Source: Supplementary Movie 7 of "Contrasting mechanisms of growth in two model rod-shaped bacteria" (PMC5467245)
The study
The authors ask how rod-shaped bacteria regulate sidewall growth at different growth rates. They film the actin-like protein MreB, as a proxy for cell wall synthesis, in Bacillus subtilis and Escherichia coli growing in different media and during a change of medium.

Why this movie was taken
It shows the growth of E. coli cells when nutrient-poor S medium is replaced by nutrient-rich LB medium in a perfusion microfluidic chamber at 37 °C. For the shift experiments the methods name E. coli carrying MreB-msfGFP (a functional fluorescent fusion at the native locus), but this movie is phase contrast only, so no fluorescence is shown and there are no marker colours. Single panel, labelled E. coli. The printed clock runs from 00:00:00 to 02:30:00, apparently hours:minutes:seconds. The caption says t=0 is the medium switch; whether clock zero is exactly that moment is not stated separately. No scale bar is given. The large squarish object at the right is not identified in the paper.

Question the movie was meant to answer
How do the growth and the dimensions of individual E. coli cells behave, over time, when the medium is changed from S to LB?

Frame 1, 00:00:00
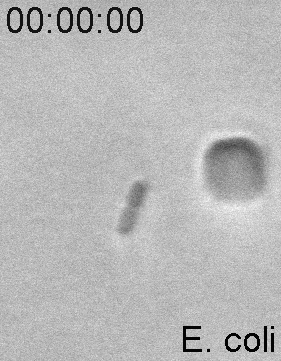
A rod-shaped E. coli grows by enlarging a closed peptidoglycan wall that holds in turgor. From other work, Rod complexes (MreB filaments with the synthases RodA and PBP2) insert new strands around the sidewall, so the rod lengthens while keeping its width; class A penicillin-binding proteins add further material, and an FtsZ-organised divisome builds the new poles at midcell. Growth rate is set largely by ribosome content. In poor medium, where cells must make more of their own building blocks, they grow slowly and stay short and thin; in rich medium they become longer and wider. The switch from S to LB asks how quickly one cell moves between these states, and whether elongation, width and division adjust together or at different times.

Here a single short, slim rod is late in its division cycle: it narrows at midcell, with a slightly paler gap between two halves of nearly equal length, as expected of FtsZ-guided septation. Phase contrast cannot tell whether the septum has closed, so these may already be two attached sisters. The size fits a cell still adapted to S medium, and at clock zero LB has probably had no time to change its dimensions. One frame cannot show its growth rate.

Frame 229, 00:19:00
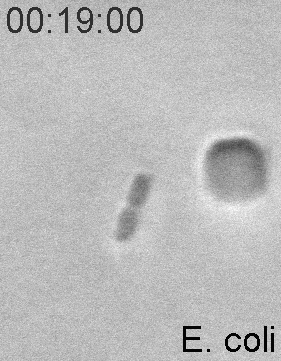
The cell grows in both length and width while it completes the division it had already begun. Pole to pole, the pair lengthens by roughly a quarter in 19 minutes, shared about equally between the halves. The gain is steady, with no pause or jump, so sidewall insertion evidently continues while the septum is being built. If exponential, length alone would double in about 55 to 60 minutes, well short of the roughly 20 minutes typical of E. coli in LB at 37 °C. Elongation is probably still limited by the machinery made in S medium, though LB may also have arrived later than clock zero.

Both halves also become about 10 to 15% wider, as their side edges move apart without losing sharpness. Volume is therefore probably growing faster than length. In other work, E. coli released from stationary phase into fresh LB widen within minutes, perhaps because envelope synthesis lags volume growth (PMC8009875).

The waist deepens, most clearly from about 9 minutes, and the new poles become rounder, as expected when FtsZ-guided synthesis builds the septum and amidases split it. The sisters remain end to end, and closure cannot be confirmed.

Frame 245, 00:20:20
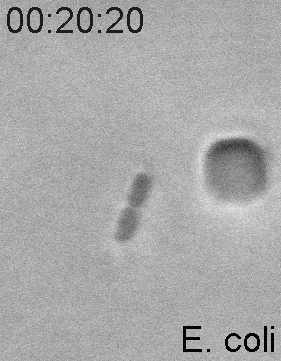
The two sisters carry on as before, with no visible change of state in these 80 seconds. At the earlier pace the pair should lengthen by only about 2%. The poles move apart by about that much at most, which is no more than the blur at the cell ends, so this interval neither shows nor excludes a faster growth rate. It does argue against a sudden jump in length or width. That fits growth limited by how fast the cell can make ribosomes, envelope precursors and wall enzymes, a remodelling that in other nutrient-upshift work takes many minutes.

The sisters remain joined end to end at a narrow waist, so daughter separation, which needs amidases to split the shared septal wall, is not visibly complete. The waist looks a little crisper, but that may be focus. The cells look darker, but so does the background, so this is not evidence of denser cytoplasm.

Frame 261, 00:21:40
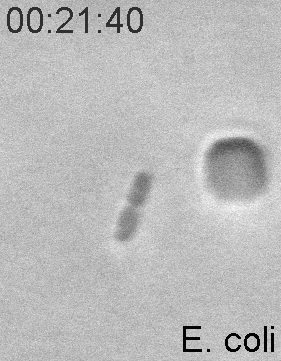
The two sisters pass these 80 seconds without a visible change of state. The distance between their outer poles grows by about 1% at most, within the blur at the cell ends. The earlier pace predicts about 2%, so this interval cannot separate steady growth from a modest slowing or quickening. Width shows no change that can be resolved over so short a time, as expected if the slow widening of the first 19 minutes simply continues.

The sisters stay almost in line and joined at the waist, with at most a faint sideways step there. In other work, daughter E. coli often bend or shift against each other once amidases have cut the shared septal wall. Their near-alignment is therefore compatible with a remaining wall or outer-membrane link, although fully separated cells held in the chamber could also stay aligned. The crisper waist noted earlier has softened again and the cells and background have both brightened, which supports focus and illumination, rather than septation or cytoplasmic density, as the cause of those differences.

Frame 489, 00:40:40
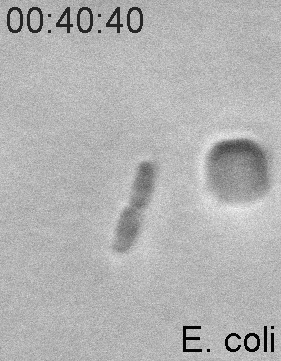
Both sisters keep elongating and widening, adding sidewall to their own halves while staying in contact. The pair lengthens by about 30% in 19 minutes, with similar gains in each sister and no burst or pause. If exponential, that means doubling in length in a little under 50 minutes, modestly quicker than before. This is still well below typical LB growth, probably because ribosomes and envelope precursors are still building up, or because LB arrived late.

Each sister gains almost a further tenth in width, reaching about 25% above the start. New surface therefore goes into girth as well as length, and volume has probably grown faster than length alone shows. In other work, widening after nutrients return is explained by envelope synthesis lagging volume synthesis by about 10 minutes (PMC8009875); here that remains a guess.

The sisters now meet at a small but clear sideways step. This suggests that the shared septal wall is largely split, though a remaining link cannot be excluded. Neither sister shows a clear new midcell constriction, so their own division has not visibly begun.

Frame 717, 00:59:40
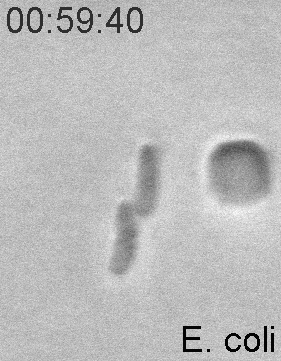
The sisters have now clearly quickened their growth, and their new poles slide past each other. Each rod lengthens by roughly half in 19 minutes, implying a doubling time near 30 minutes if growth is exponential, against about 50 before. The gain builds gradually and seems somewhat larger in the second half, although pole blur limits that comparison. This fits a cell whose ribosomes and envelope precursors are increasing in LB, letting its wall enzymes insert more sidewall; a late arrival of LB could add to the delay. The two sisters respond alike, as expected from the shared cytoplasm they inherited.

Widening stops by about 45 to 50 minutes, leaving both rods about a quarter to a third wider than at the start. Further growth therefore goes into length. The new poles now overlap side by side, so the shared septal wall is probably split, and elongation against surface drag likely pushes them past one another. The lower sister develops a shallow indentation above midcell in the last minutes, a possible early division site, while the upper sister shows none: both are still elongating without a closed new septum.

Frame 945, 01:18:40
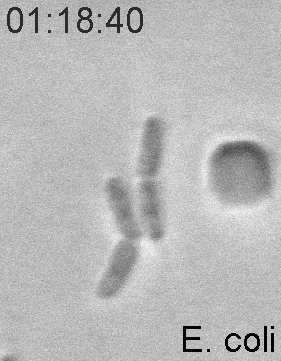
Both sisters divide in quick succession while elongation speeds up further. Each lineage gains about 70% in length in 19 minutes, implying doubling near 25 minutes, approaching typical LB growth. This gradual approach supports a slow build-up of ribosomes and precursors over a single abrupt step.

The lower sister constricts first, as its indentation deepens visibly by 01:02:40 and becomes a clear gap by 01:06; the upper sister follows about 6 minutes later. FtsZ-guided septation thus proceeds without obviously halting sidewall growth. The new daughters start markedly longer than the half-cells at clock zero, as expected if elongation outpaces division. Models of nutrient upshift attribute such a delay to cells favouring ribosomes over division proteins (PMC10163005); replication catching up late is another explanation.

The lower pair hinges into a bend, suggesting that amidases have largely split its septum, while the upper pair stays nearly aligned. The daughters keep the greater width their mothers had reached, without widening further; the lowest is about a tenth wider than its sister and cousins.

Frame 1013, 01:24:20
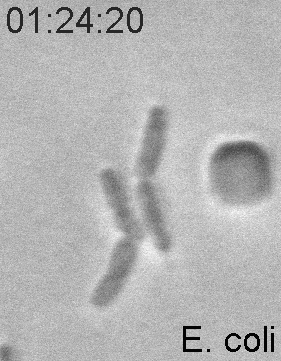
The four daughters keep elongating at the faster pace, each gaining about 17 to 20% in under 6 minutes. If growth is exponential, this means doubling in roughly 23 to 25 minutes, close to the previous estimate, so growth may be levelling off near typical LB growth, although this short interval cannot exclude a small further rise. All four respond alike, as expected if they inherited similar ribosomes and precursors.

The upper pair now hinges too: its lower daughter swings its free pole outward and comes to lie nearly parallel to its neighbour in the other lineage. Amidases have therefore probably split most of this septum as well, a few minutes behind the lower pair, while elongating neighbours push against each other. The poles still touch, so a remaining link is possible.

The topmost and lowest rods hold the width they had reached, so sidewall insertion goes chiefly into length. Both daughters of the lower lineage narrow slightly near their middles by the end, the inner one a little more, which may be early FtsZ-guided constriction but is not yet convincing.

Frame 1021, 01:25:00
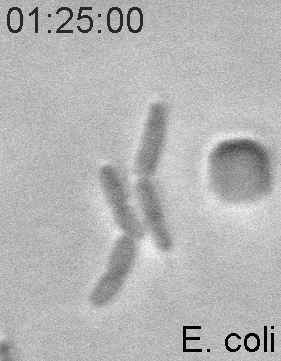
The four daughters simply carry on elongating, with no clear change of state in these 40 seconds. At the last pace (doubling in about 23 to 25 minutes) each rod should lengthen by about 2%. The gains I can make out are roughly that size, but no larger than the blur at the poles, so they are compatible with continued fast sidewall insertion without testing whether the rate has levelled off. The whole group shifts together with the nearby fixed-looking object, so that movement is drift rather than cells pushing each other.

Both hinged pairs keep their angles and touching poles, and no rod measurably widens. The shallow waists of the two lower-lineage daughters persist, and the inner one, just past its middle, is slightly the deeper. A similar dent in their mother preceded division, so FtsZ-guided constriction is probably starting in both, although neither has yet closed.

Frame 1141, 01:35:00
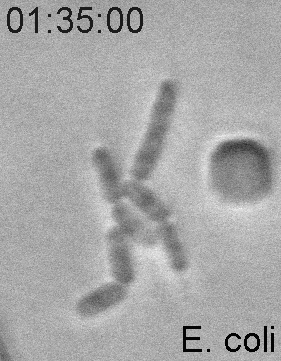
Three of the four daughters divide while all four lineages keep elongating fast, so division is now keeping pace with growth. The shallow waists of the two lower-lineage daughters deepen, confirming them as division sites, and both become clear gaps by about 01:28 to 01:30. The lower daughter of the upper lineage follows near 01:33; the topmost has no convincing septum. These divisions come about 20 to 25 minutes after their mothers', and each lineage gains roughly 35 to 40% in 10 minutes, implying doubling in about 21 to 24 minutes. The match suggests that FtsZ-guided septation, coupled to replication, is catching up with the accelerated wall growth.

The lowest new pair hinges quickly, probably as amidases split its septum, while crowding shoves the cells past one another. One inner daughter's free half turns pale and blurred, more likely tilted out of focus than lysing. The topmost rod becomes about a tenth slimmer as it lengthens and its outer niece is slimmer still, while the lowest rod stays nearly as wide. The earlier widening is thus no longer growing, and lengthening dominates.

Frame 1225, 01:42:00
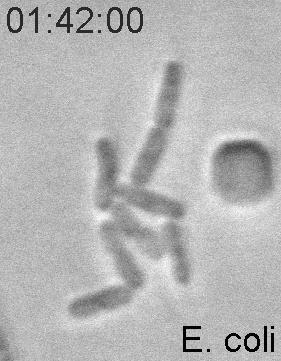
The topmost daughter now divides too, completing this round: a shallow waist appears by about 01:37 and becomes a distinct gap by 01:38 to 01:39, a few minutes after the third division. The single starting rod, possibly two attached sisters then, has become eight compartments. This lag fits independent FtsZ-guided division in each cell, since small differences in size and replication timing build up even between close relatives.

All the rods keep elongating, by about 20 to 27% in 7 minutes, implying doubling in roughly 20 to 25 minutes. That overlaps the last two estimates, supporting a plateau near typical LB growth, probably because ribosome and envelope-precursor supply has caught up.

The pale inner daughter lengthens like its neighbours and its outline becomes easier to follow, which argues against lysis and for a tilted or partly stacked cell. Growth in the crowd turns the inner rods, and sister poles in two pairs now sit offset sideways, so amidases have probably split those septa. No rod widens; the topmost and lowest become slightly slimmer, as if wall synthesis had caught up with volume growth.

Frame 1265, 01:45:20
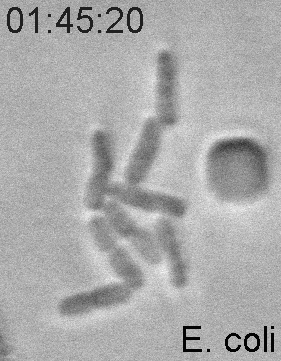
Division now begins again in one cell, while the last pair to divide comes apart. The inner daughter of the lowest pair develops a waist near midcell from about 01:44:20, and by 01:45:20 a paler gap crosses it, as expected of FtsZ-guided septation. Its mother divided at about 01:28 to 01:30, so this cycle is only about 15 minutes, shorter than the length-doubling time. That is possible if new rounds of replication, started after the upshift, are now reaching termination and releasing divisions faster; a single cell cannot establish this.

In the topmost pair, the sister poles slip sideways past each other and the rods hinge, about 6 minutes after their gap appeared, so amidases have probably split most of that septum.

The rods lengthen by roughly 10 to 15%, compatible with the plateau given the blur. The leftmost rod bends more sharply at mid-length, but this could be crowding rather than a division site. No rod clearly widens.

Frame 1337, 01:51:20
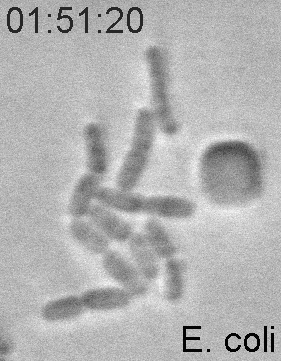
Most of the colony goes through its next round of division while growth stays fast. The leftmost rod, the pale inner rod and the rod beside it, and the lowest rod all gain clear gaps by about 01:50, joining the cell that led at 01:45. A waist forms near midcell in the crosswise rod from about 01:48, but it has not clearly closed. The leftmost rod's bend proves to be its division site, and the pale rod's division argues strongly against lysis.

These divisions come roughly 15 to 20 minutes after the mothers', while the rods I can measure lengthen by about 20 to 25% in 6 minutes, doubling in around 19 to 23 minutes. Division is therefore keeping up with, and perhaps slightly outrunning, elongation, probably as replication rounds begun after the upshift finish. The topmost sisters, born last, lengthen without a convincing waist, as expected from their age.

Several new cells look plumper, but mostly because they are short; none is wider than the rods of half an hour before, and the topmost is clearly slimmer.

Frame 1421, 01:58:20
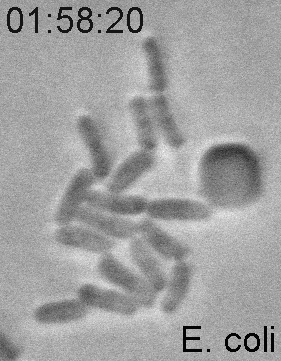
The colony completes another division round while elongation stays fast, bringing the single starting rod to about sixteen compartments. The topmost sisters, last in the previous round, divide now: the lower shows a gap by about 01:52:40, the upper by 01:53:40 to 01:54:40. That is about 15 minutes after their mother's gap, close to the short cycles seen elsewhere, so rapid division extends across the lineages. The crosswise rod's waist has also become a clear gap by 01:52:40.

Rods I can measure lengthen by about 23 to 30% in 7 minutes, doubling in roughly 18 to 23 minutes. This still fits a plateau set by ribosome and envelope-precursor supply. No recently born cell yet has a convincing new waist.

The lowest sisters' poles slip sideways from about 01:54, and the topmost pairs bend at their joints, as expected when amidases split the septa and growth pushes cells apart. Several lower rods look broader than the topmost ones mainly because the topmost has slimmed almost to the starting width, while the lowest and outer crosswise rods keep much of the early widening. Changing focus makes the exact difference uncertain.

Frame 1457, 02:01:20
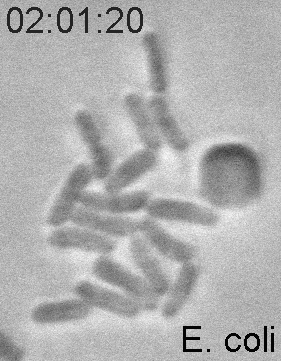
The sixteen-cell colony is mainly elongating between division rounds, with no new gap closing in these three minutes. The rods I can measure lengthen by roughly 8 to 16%, averaging a doubling time near 20 minutes. Pole blur makes each estimate loose, but the gain still fits the plateau and suggests that the supply of ribosomes and envelope precursors is sustaining fast wall insertion.

The crosswise pair now hinges. The outer sister tilts downward as it lengthens past the squarish object, which may deflect it, and the sister poles become offset. Amidases have probably split much of this septum, about 7 to 8 minutes after its gap appeared. Growth also swings the short rod beside the topmost pair away from its neighbour.

The upper-left rod develops a bend with a faint waist near midcell, clearest at the end. Early FtsZ-guided constriction is possible, but it needs to deepen. The lower rods still look broader than the topmost ones, without measurable further widening.

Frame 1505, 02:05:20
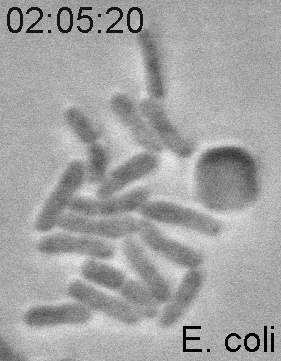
The next division round now begins in two cells while the rest of the colony keeps elongating. The upper-left rod's faint waist deepens and a gap crosses it by about 02:03:20 to 02:04:00, so it was a division site. The broad rod low in the colony constricts and separates into two outlines by about 02:04:40, making roughly eighteen compartments. Since most of the previous round closed between about 01:45 and 01:53, cycles remain short, consistent with FtsZ-guided septation following replication rounds started in rich medium.

Both new pairs already sit at a slight angle or offset, perhaps because amidases begin splitting the septum early and crowding pushes on the joint. The paler sister in the lower pair is more likely tilted out of focus than damaged.

Most measurable rods lengthen by about 10 to 18% in 4 minutes, averaging a doubling time near 20 minutes, so the plateau holds. The inner crosswise rod shows a possible waist, not yet a convincing gap. No rod measurably widens.

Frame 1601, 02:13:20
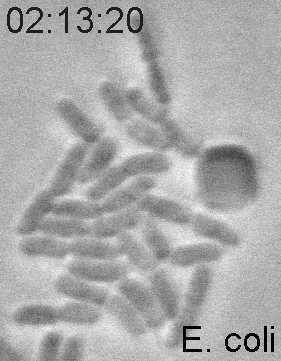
Most of the colony now divides in one burst, going from about eighteen to about thirty compartments while elongation stays fast. The inner crosswise rod's possible waist becomes a clear gap by about 02:08, as do several central rods. The outer crosswise and lowest rods follow by about 02:09 to 02:10, the upper-left slanting rod by 02:12, and the topmost rod last. This order broadly repeats the previous round, so relatives retain some synchrony.

Cycles now last roughly 18 to 22 minutes, and measurable rods or new pairs lengthen by about 29 to 34% in 8 minutes, doubling in 19 to 22 minutes. FtsZ-guided division, which briefly outran growth, now about matches it, probably because replication has settled to the LB growth rate.

The pairs born around 02:04 elongate without new gaps, as their age predicts. The long curved rod shows only a possible waist. Lower rods are still a little broader than the topmost ones, but the gap has shrunk, so the colony seems to be settling to a more uniform, slimmer width, as far as crowding and focus allow. Two cells entering at the lower edge come from outside this lineage.

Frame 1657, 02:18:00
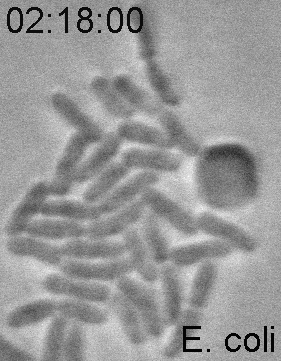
The colony is mostly elongating between division rounds, while two stragglers finish the round that most cells completed earlier. The long curved rod's possible waist deepens, and by about 02:17 to 02:18 it has become two rods meeting at an angle. A long rod at the lower right edge also shows a clear gap by about 02:15:40, bringing the lineage to about thirty-two compartments. Both therefore look like ordinary FtsZ-guided divisions delayed by a few minutes, as expected when cell-to-cell differences in birth size and replication timing accumulate.

Measurable rods lengthen by about 17 to 21% in under 5 minutes, doubling in roughly 17 to 21 minutes, so fast sidewall insertion continues at or near the plateau.

Growth also rearranges the crowd. The lowest pair arches at its joint as the outside cells elongate against it, and the upper-left pair kinks, probably with septa largely split. The pale rod near the top sharpens as it turns, supporting tilt rather than damage. No rod widens beyond the blur.

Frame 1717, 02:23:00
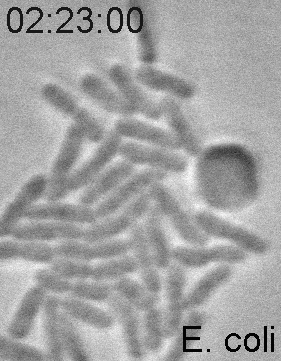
The next division round begins low in the colony and spreads to its upper-left edge, while the other cells are still elongating. By 02:22 to 02:23, gaps cross a lower-left rod and a rod in the lower central group, and the outermost upper-left rod gains a narrow waist. Two inner rods have shallower waists that may not have closed. The lineage thus reaches roughly thirty-five compartments. Exact parentage is hard to follow, but this comes about 15 to 19 minutes after the first divisions of the previous round, so FtsZ-guided septation remains fast.

Measurable rods lengthen by about 13 to 23% in 5 minutes, averaging a doubling time near 20 minutes, so the plateau holds.

The lowest pair, arched earlier, now comes apart: one sister swings steeply away as the outside cells grow in beneath the joint. Near the top, a slim rod pivots at its upper pole. In both, the septum is probably largely split. No rod measurably widens.

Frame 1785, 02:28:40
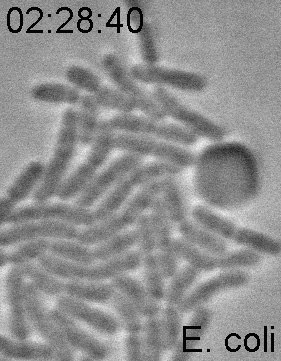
The colony is now in the middle of its next division round, with septation spreading from the low and upper-left cells to the right side and upper edge while elongation stays fast. The outermost upper-left rod's waist becomes a clear division, and its sisters fold from nearly straight to roughly a right angle, so amidases have probably split most of that septum. The rod beside it gains a gap by about 02:26 to 02:27, as does the outer rod below the squarish object by about 02:26. Nearby, two inner rods become pairs kinked at their joints. The lineage probably exceeds forty compartments, though overlap prevents an exact count.

Measurable rods or new pairs lengthen by about 20 to 27% in under 6 minutes, averaging a doubling time near 19 minutes, so fast wall insertion continues at the plateau. The topmost rod elongates without a convincing waist, in keeping with its late division last round.

The slim pivoting rod swings further outward past the squarish object, probably pushed by its elongating neighbours. No rod measurably widens.

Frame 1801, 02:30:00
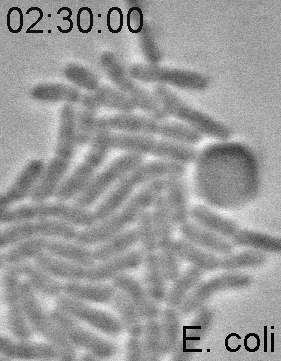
Fast growth and division continue to the end of the movie. A rod on the upper-left edge, gently curved at 02:28:40, kinks sharply near mid-length by about 02:29:40 to 02:30:00. A shallow waist marks the joint, and the upper half swings more upright. FtsZ-guided septation has probably finished there, with amidases opening the joint as neighbours push. The pair below the squarish object also bends slightly more at its gap. Rods lengthen by only a few percent, compatible with the roughly 19 to 20 minute doubling but too little, given the blur, to test it.

Over the whole movie, elongation quickens gradually from about 55-minute doubling in length to near 20 minutes by roughly 95 minutes. Division first lags, leaving longer cells, then catches up. Width responds first: the rods widen by about a quarter to a third in the first 45 to 50 minutes, hold that until about 85 minutes, and then slim, though crowding and focus blur the late values. This fits volume growth briefly outrunning wall synthesis while ribosomes and precursor supply are rebuilt, with replication adjusting later, though none of these is visible here.

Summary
E. coli grows by inserting wall along its sides and divides by building septa at midcell. From other work, MreB-guided enzymes do the first and the FtsZ divisome the second; phase contrast shows only the resulting shapes. At clock zero one short, slim, constricted rod is probably still in its S-medium state. Its two halves begin to widen within the first minutes, gaining about a quarter to a third in width by 45–50 minutes. They elongate continuously, doubling in length in about 55 minutes at first and a little under 50 by 40 minutes. Elongation then quickens: near 30 minutes' doubling at 40–60 minutes, about 25 by 1:19, and near 20 from about 1:35 to 2:30.

Division lags first. The sisters become long before dividing at about 1:03–1:12, and their daughters start longer than the original halves. Later rounds come at about 1:28–1:39, 1:44–1:55 and 2:03–2:18, with another under way from 2:22. The lineage reaches eight compartments by 1:42, about sixteen by 1:58 and probably over forty at the end. A gradual rise in ribosomes and envelope precursors probably sets this time course.

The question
The movie answers this largely, for one lineage. Individual cells speed up their elongation gradually, over roughly 95 minutes, without a visible pause or burst. Length and width follow different courses. Width rises smoothly from the start, by about 10–15% at 00:19:00 and 25% at 00:40:40, and levels off by about 50 minutes, just as elongation accelerates. The cells' side edges stay sharp, and the fixed object beside them keeps its size and sharpness, so this is not defocus. Comparing 00:00:00 with 00:59:40, each half has become a longer and wider rod before dividing again. At 01:42:00 and 02:05:20, even recently divided cells are mostly longer than the original halves.

After about 1:25 the rods slim. The isolated topmost lineage falls back almost to the starting width by 1:58, and lower rods follow more slowly. Crowding and a focus change after about 1:50 make late widths uncertain. One lineage, with no scale bar, no visible MreB and uncertain LB arrival, cannot give population rates or explain the mechanism.

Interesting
First, width responds before fast elongation, then recedes. In other work E. coli leaving stationary phase in LB widen by about 25% within an hour and then slim, explained by wall synthesis lagging volume synthesis by about 11 minutes (PMC8009875). The same may hold here, and volume would then grow faster than length early on. I am fairly sure of the widening, less of how far the slimming goes. Membrane-stained z-stacks with lineage tracking would test it.

Second, division lags elongation, then cycles briefly shorten to about 15 minutes before matching growth near 20. Replication rounds begun before the shift may delay division, or cells may favour ribosomes over division proteins (PMC10163005). I am fairly sure of the lag, less of the overshoot. Tracking labelled replisomes and FtsZ in many lineages would separate these.

Third, the first sisters stay closely aligned for some 20–40 minutes, whereas later pairs often hinge or slip within about 8 minutes of a visible gap. Septal splitting may quicken with growth, or crowding may simply bend the joints. I am moderately sure of the difference, unsure of its cause. Amidase mutants and isolated fast-growing cells could separate these.

